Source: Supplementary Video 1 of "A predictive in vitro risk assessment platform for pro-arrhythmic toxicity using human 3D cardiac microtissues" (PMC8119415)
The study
The authors mix cardiomyocytes made from human induced pluripotent stem cells with human cardiac fibroblasts, let them self-assemble into scaffold-free 3D microtissues, and record action potentials optically to test compounds for arrhythmia risk.

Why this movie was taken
It is part of the basic description of the microtissues. Stem cell-derived cardiomyocytes plus 5% human ventricular cardiac fibroblasts were seeded in non-adhesive agarose with round, hemispherical-bottomed microwells (35 per gel, moulded from 800 µm diameter pegs), and filmed after 1 day in 3D culture under 1 Hz electrical field stimulation. No test compound is mentioned. This is a transmitted-light view with no fluorescent marker: one dark microtissue in its microwell at the centre, with parts of neighbouring wells at the edges. Whether the cardiomyocytes were lactate-purified is not stated for this movie. No scale bar or clock is printed, and the frame interval is not given.

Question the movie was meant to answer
What do the shape and behaviour of a microtissue look like one day after seeding, under electrical pacing?

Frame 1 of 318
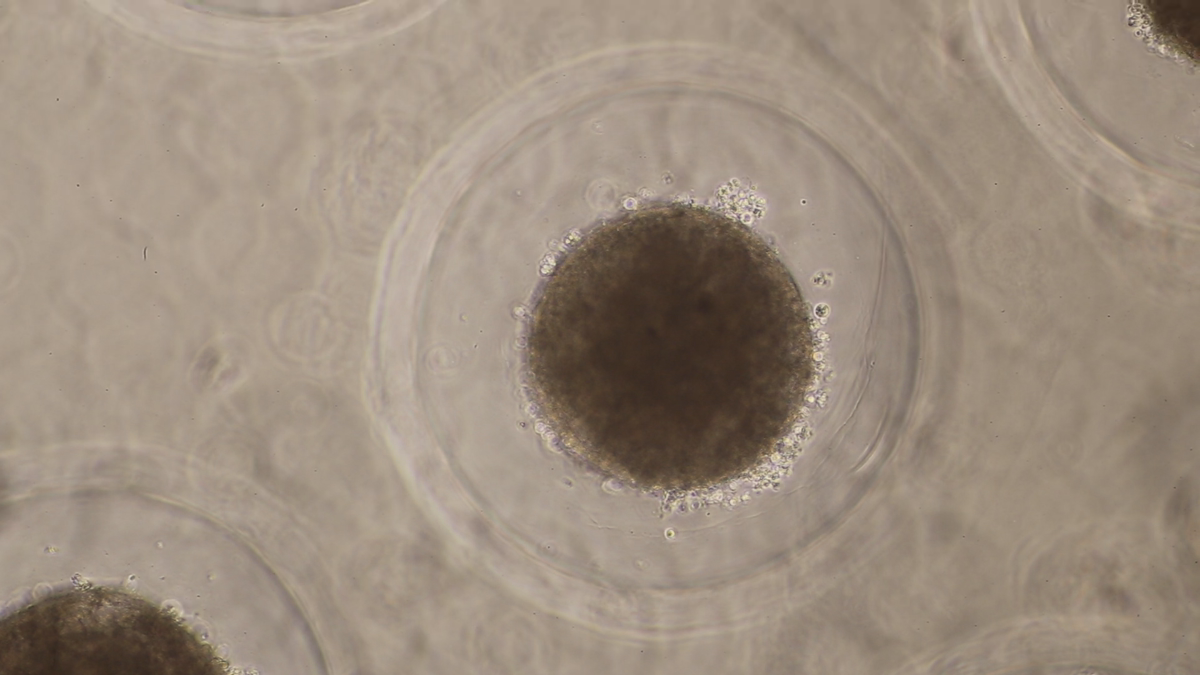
Human stem cell-derived cardiomyocytes, with 5% cardiac fibroblasts, have gathered into a single ball of tissue within a day of seeding. Agarose gives cells nothing to grip, so they settle into the rounded well bottom and bind one another. In other spheroids, cadherin adhesion and actomyosin tension drive this compaction, with fibroblasts adding matrix and pulling force. Here the tissue is already nearly circular in outline, with a smooth, sharply bounded edge and a core thick enough to block most of the light. It spans about half the well, perhaps 400 µm if the well matches its 800 µm peg.

Rounded, refractile cells and clumps cling to the rim, most densely along one side. They are probably dead or unincorporated cells left out of the aggregate, though no viability marker confirms this.

In working cardiomyocytes, a field pulse depolarises the membrane, calcium entry triggers release from the sarcoplasmic reticulum, and myofilaments shorten; gap junctions spread excitation between cells. Pacing at 1 Hz therefore tests whether this young tissue contracts as one unit, which would show as the whole rim moving together. A single frame cannot reveal whether it is beating, or whether it is relaxed or contracted now.

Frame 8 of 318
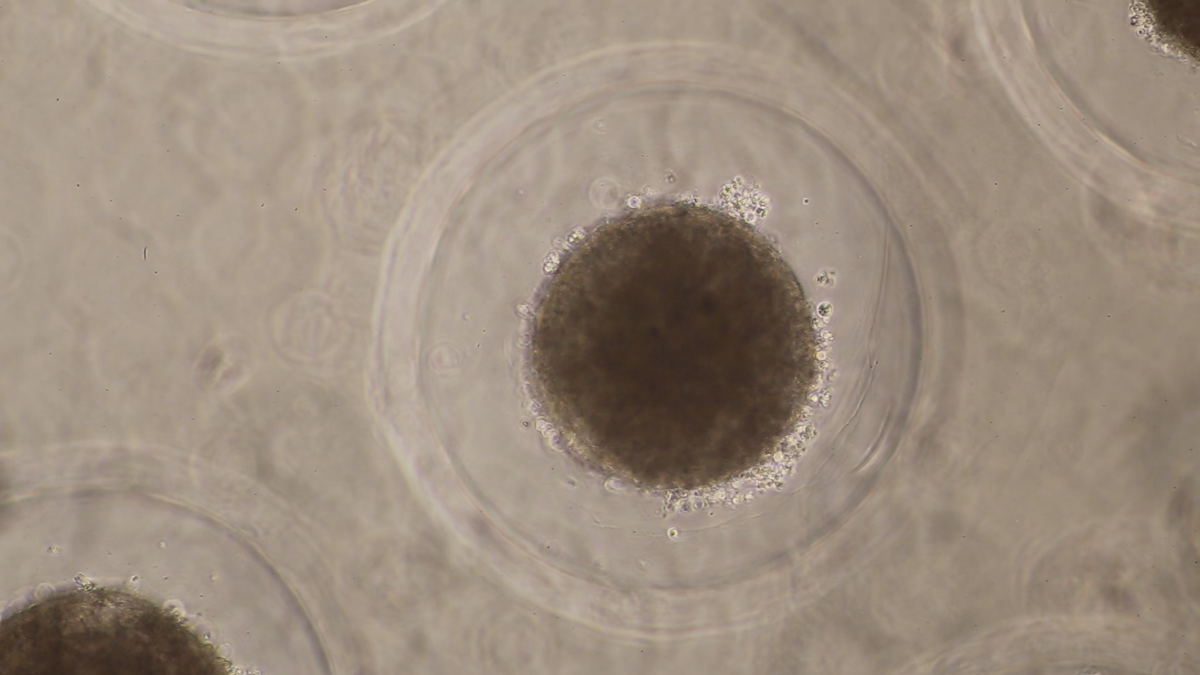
The microtissue is already beating: the opening frames catch one contraction. At frame 1 the tissue is partway into shortening. By frames 2 to 5 it is held in a slightly stretched shape, its long axis about 1% longer and its short axis slightly narrower, and by frame 8 it is beginning to let go. Its overall size hardly changes, as expected of a nearly incompressible ball in which some regions shorten and others are pushed out. The larger sideways shift is shared by the well and neighbouring tissue, so that part is movement of the gel or view rather than work by the cardiomyocytes.

In working cardiomyocytes this is the interval when released calcium holds myosin on actin, before pumps and exchangers remove it. The edges of the neighbouring microtissues also deform within these frames. That would fit a stimulus reaching all the wells together, but one event cannot show it. The deformation is only a few micrometres, so a full return to rest and then repetition at a steady interval are needed to call it a paced beat.

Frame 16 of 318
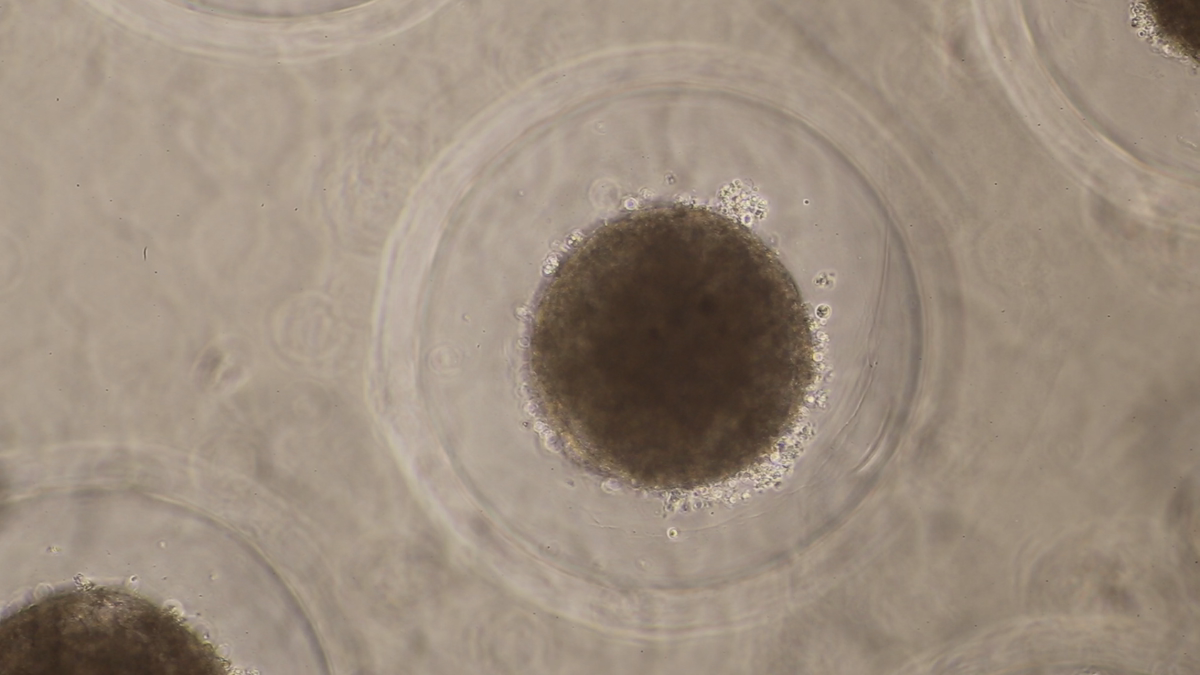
The microtissue now relaxes from its opening contraction. The cell-laden rim drops back inward by about 1 to 2% of the tissue's diameter, carrying its attached rounded cells, while the lower flank with fewer cells eases back outward. The well wall barely moves, so this is recoil of the tissue itself. The deformation is half gone by about frame 9 or 10, and the ball is at rest, and slightly rounder, by about frame 12.

In cardiac muscle generally, calcium removal lets myosin detach and stretched elastic elements return the tissue to shape. The opposite movements of the two flanks, rather than an even widening all round, suggest that the forces do not cancel equally. Cardiomyocytes reaggregated for only a day probably lack a shared fibre axis. Passive rocking in the non-adhesive well could add to the lean. The quick, complete return fits a twitch, but repetition at a steady interval is still needed to call it paced.

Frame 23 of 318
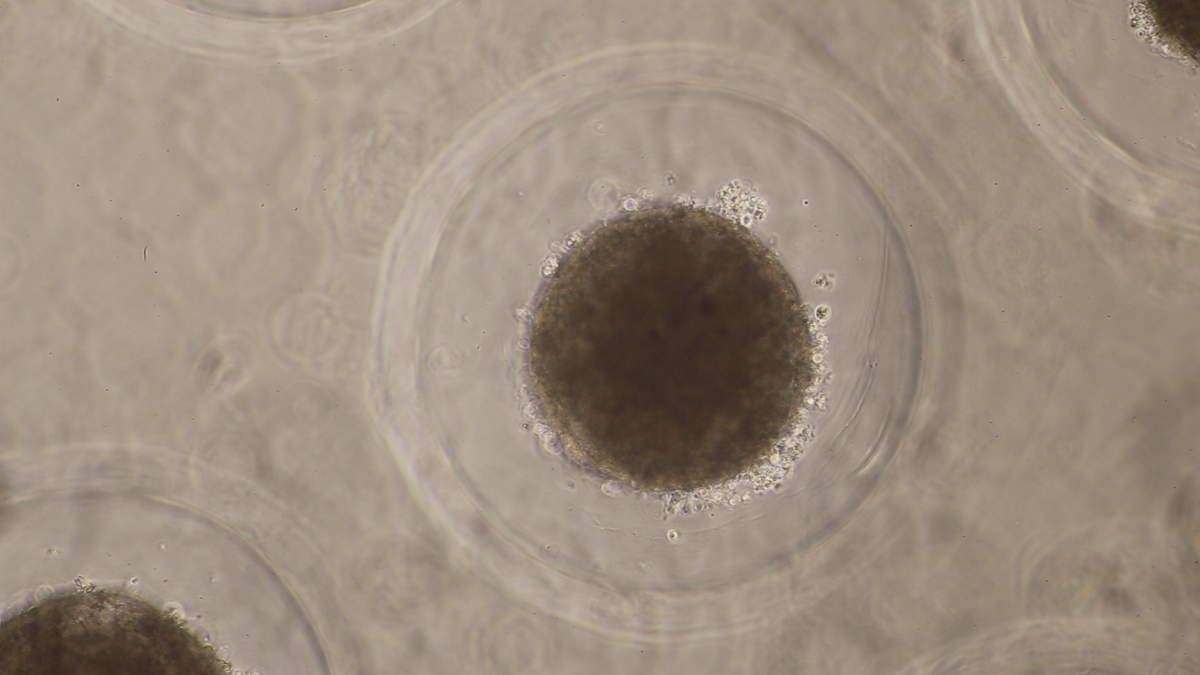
The microtissue is at rest between beats. Its diameter and outline hold, and the rounded cells on its rim keep their places. A tiny displacement is shared with the well and the neighbouring microtissue, so it is movement of the view or gel rather than shortening.

The opening contraction has recoiled completely and nothing has followed it yet. The cardiomyocytes are probably in the diastolic part of the cycle, with low cytosolic calcium leaving few myosin heads bound to actin. At an ordinary 25–30 frames per second, the movie so far would cover slightly less than one 1 Hz cycle, so the next paced beat would be due within the following several frames. If the tissue instead stays still well beyond that, failed capture or an irregular rhythm would become more likely, unless the frame rate is much higher.

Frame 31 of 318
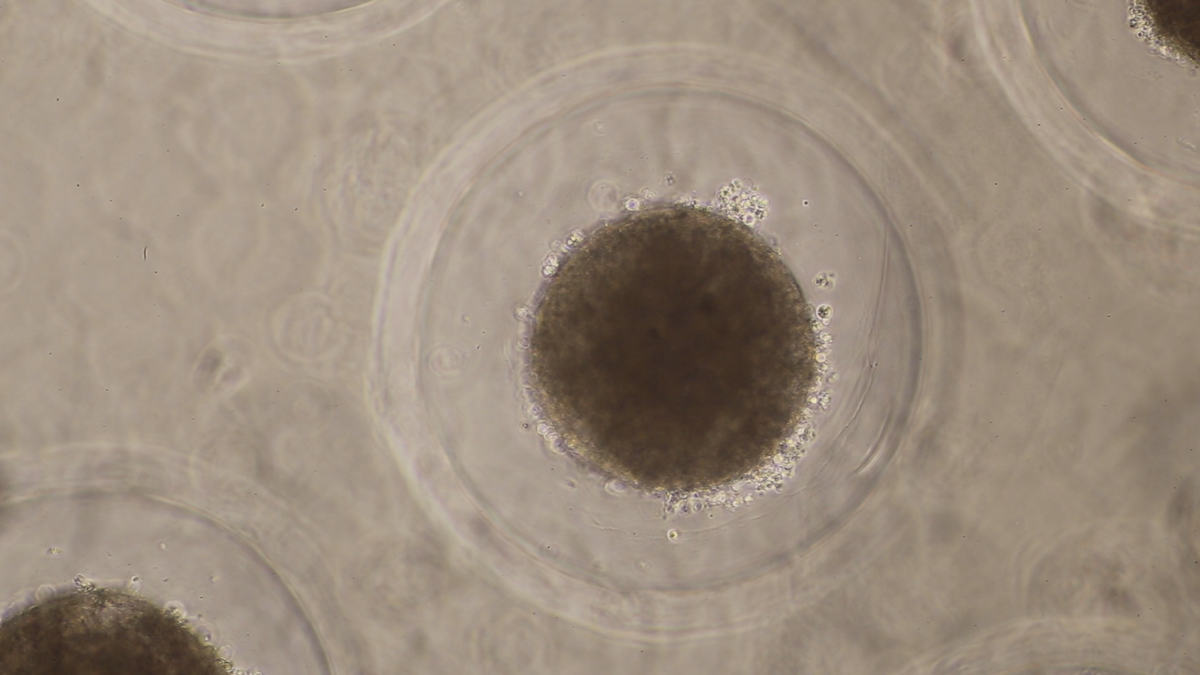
The microtissue starts a second contraction, about 30 frames after the one under way when the movie opened. It stays at rest until about frame 29. Then its surface texture and parts of its rim change abruptly: the lower flank with fewer cells begins to pull inward first, and within the next frame or so the cell-laden side moves outward with its rounded cells. The well wall stays still, so movement of the whole view does not explain it. The overall diameter has not clearly fallen, so this is an uneven deformation rather than shortening all round.

Such a sudden onset fits a twitch, in which a calcium rise engages the myofilaments across many electrically coupled cardiomyocytes. With no common fibre axis, some regions would shorten and others be pushed out. The edges of the neighbouring microtissues start to deform within a frame or two of this one. They share no tissue bridge, so a common trigger such as the field pulse is likely. At an assumed 30 frames per second, the spacing matches 1 Hz; further repetition would make that firm.

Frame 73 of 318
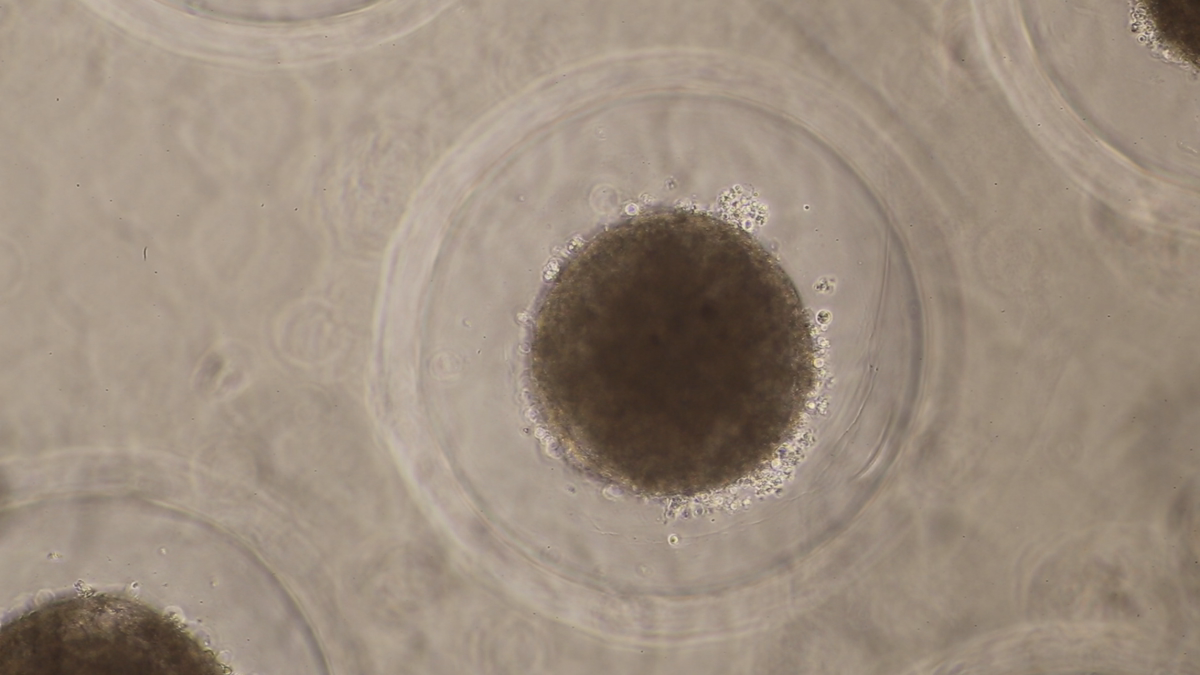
The microtissue is beating regularly: the contraction that began near frame 31 plays out fully, and the next follows about 30 frames later. The first is half relaxed by about frame 39, and the tissue then lies still until about frame 59. The lower flank is pulled inward again and the cell-laden side moves outward. Each displacement stays above half its height for about eight frames, and the ball is back at rest about twelve frames after onset. The well barely moves during the twitch, so the earlier alternatives of passive rocking or a focus change become less likely.

At an assumed 30 frames per second, the spacing matches the 1 Hz stimulus, with a twitch lasting about a quarter of a second. The neighbouring microtissues twitch at the same times although agarose separates them. Capture by the shared field is therefore the likely explanation, because independent spontaneous beating would not normally stay in step. A short twitch and long rest fit a brief calcium rise followed by reuptake and myosin detachment. Inward movement in one place with outward movement in another again suggests shortening without a common fibre axis.

Relaxed diameter and outline appear unchanged; the small downward offset is shared with neighbouring wells.

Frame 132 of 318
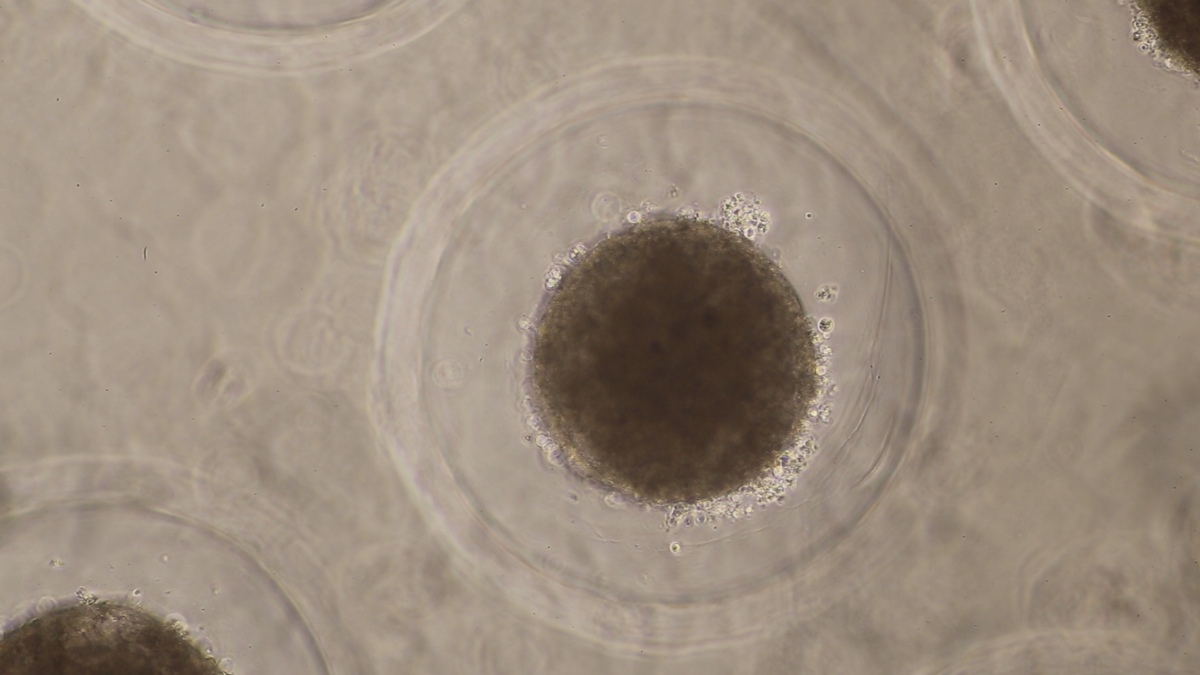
The microtissue keeps beating on schedule, twice in this stretch, and relaxes fully each time. The contractions begin near frames 90 and 120. In each, the surface texture changes abruptly, the lower flank is pulled inward and the cell-laden rim moves outward; the tissue is back at rest by about frame 102 and again by frame 132. The spacing stays at 30 frames, with no skipped cycle, and the neighbouring microtissues twitch in step. Paced capture therefore becomes more likely than a spontaneous rhythm that happens to match.

The resting diameter and outline match those at the start of the interval, apart from a downward shift shared with the wells. Calcium removal by SERCA pumps and sodium-calcium exchange is therefore probably fast enough at this rate to avoid visible residual tension. No further compaction shows, as expected over seconds. The rounded cells stay attached, so these weak twitches are not shaking them off.

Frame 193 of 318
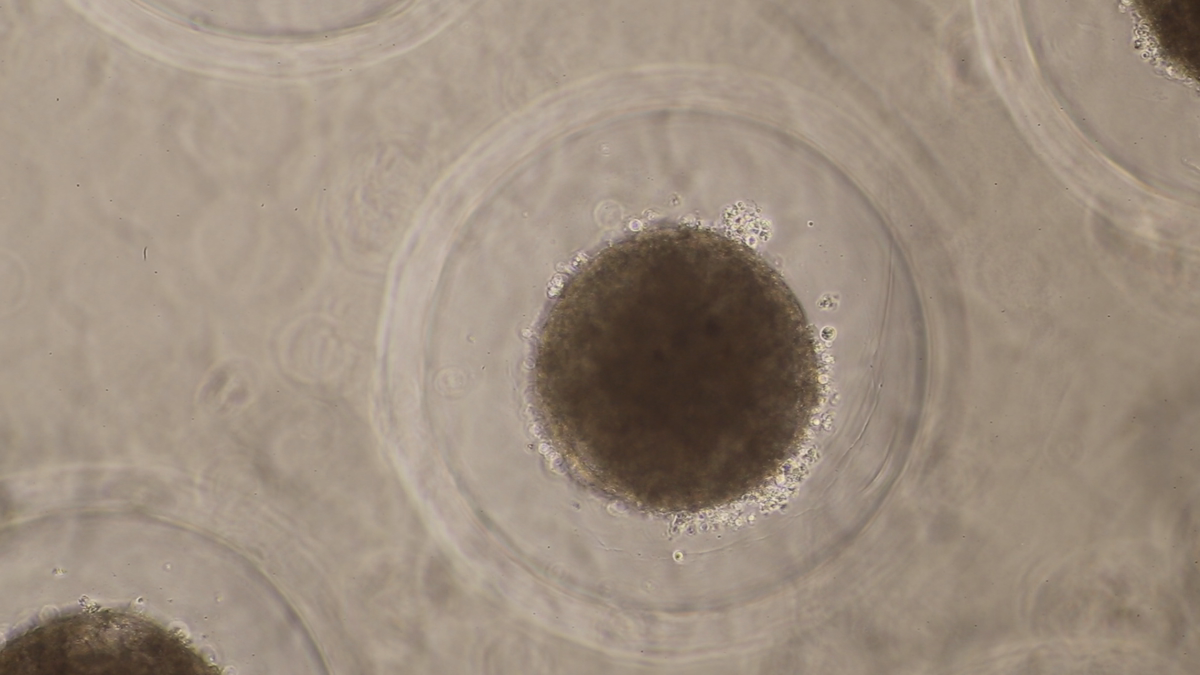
The microtissue keeps the same rhythm, with no visible sign of fatigue. It contracts near frames 150 and 180, each time with a shift in surface texture, an inward pull of the lower flank and an outward move of the cell-laden side, and it is back at its resting outline by frame 193. Both beats fall 30 frames after the one before and reach about the same displacement as earlier twitches. No cycle is missed, which strengthens the case for paced capture.

The movement reaches half its height within about one and a half frames around the whole ball, with the lower flank slightly ahead of the opposite rim. That is consistent with coupled cardiomyocytes. It does not prove conduction: the field may excite many cells directly. In engineered heart tissues with conduction of about 25 cm/s (PMC5705709), a wave would cross about 400 µm in under 2 ms, far too fast for a video frame. The small lag is more likely mechanical, as flanks that shorten first pull on the rest.

Resting width and attached rim cells are unchanged; the downward offset is again shared with the wells. Relaxation therefore still keeps pace with stimulation.

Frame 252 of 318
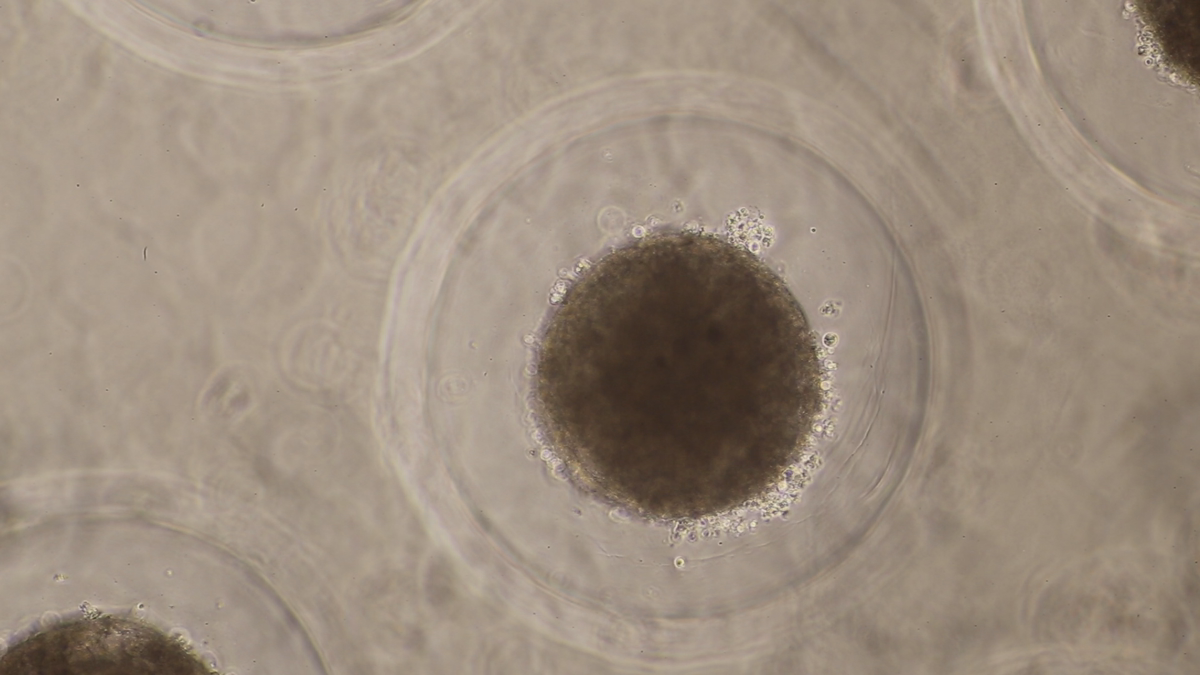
The microtissue holds its rhythm, and its twitch rises faster than it relaxes. It contracts near frame 210 and again near frame 240, lying still from about frame 222 to 237 between them. By frame 241 its texture has changed across much of the ball and its lower flank is pulled inward, and it then settles back to its resting outline by frame 252. The rise takes about three frames and the fall four to five. In cardiac muscle generally, calcium release is abrupt, whereas reuptake and cross-bridge detachment take longer, which probably explains this asymmetry.

The beats follow one another at 30 frames to within a fraction of a frame, with no drift. A stable electrical trigger, most likely the 1 Hz field, fits best, and the neighbouring microtissues still twitch in step with this one. Only changing or stopping the pacing would fully exclude a matching spontaneous rhythm.

The same flank deforms each time, suggesting a fixed local arrangement of contractile cells or well contact. Resting diameter and rim cells are unchanged, so no residual tension is visibly building up.

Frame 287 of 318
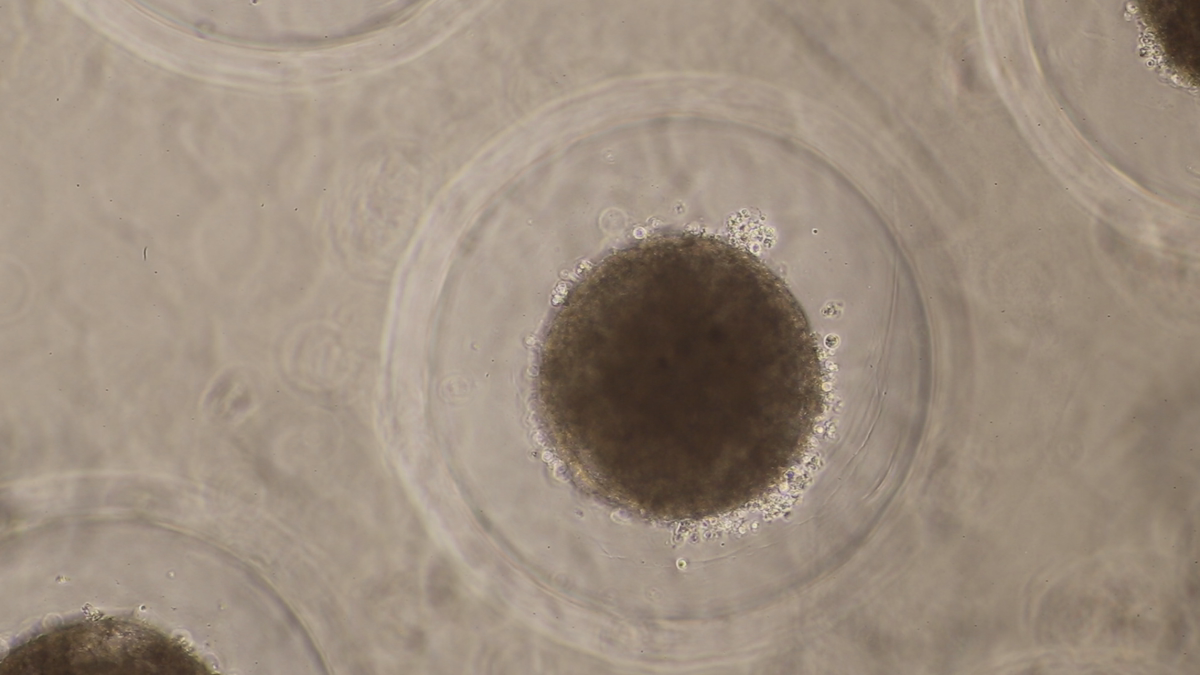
The microtissue beats again in the very next cycle, with no skip. The tissue is at rest through frame 269. By frame 275 its cell-laden side bulges outward by nearly 2% of the diameter, carrying the attached rounded cells, while the lower flank with fewer cells is pulled inward by a similar amount. The lowest part of the rim and the well stay nearly still. The bulge is gone by frame 281. This onset comes 30 frames after the last one. With the neighbouring microtissues still twitching in step, one-to-one capture of the 1 Hz stimulus is the best reading, though a matching spontaneous rhythm is not formally excluded.

The same side moves outward as in earlier twitches, which suggests that cardiomyocytes elsewhere shorten and push a softer or less contractile region out, since a nearly incompressible ball must bulge somewhere. Because the lowest rim hardly moves, contact with the well there may also anchor the ball and let it lean.

At rest, diameter, round outline and rim cells match those at frame 252, so relaxation, probably through calcium reuptake and extrusion, is visibly complete.

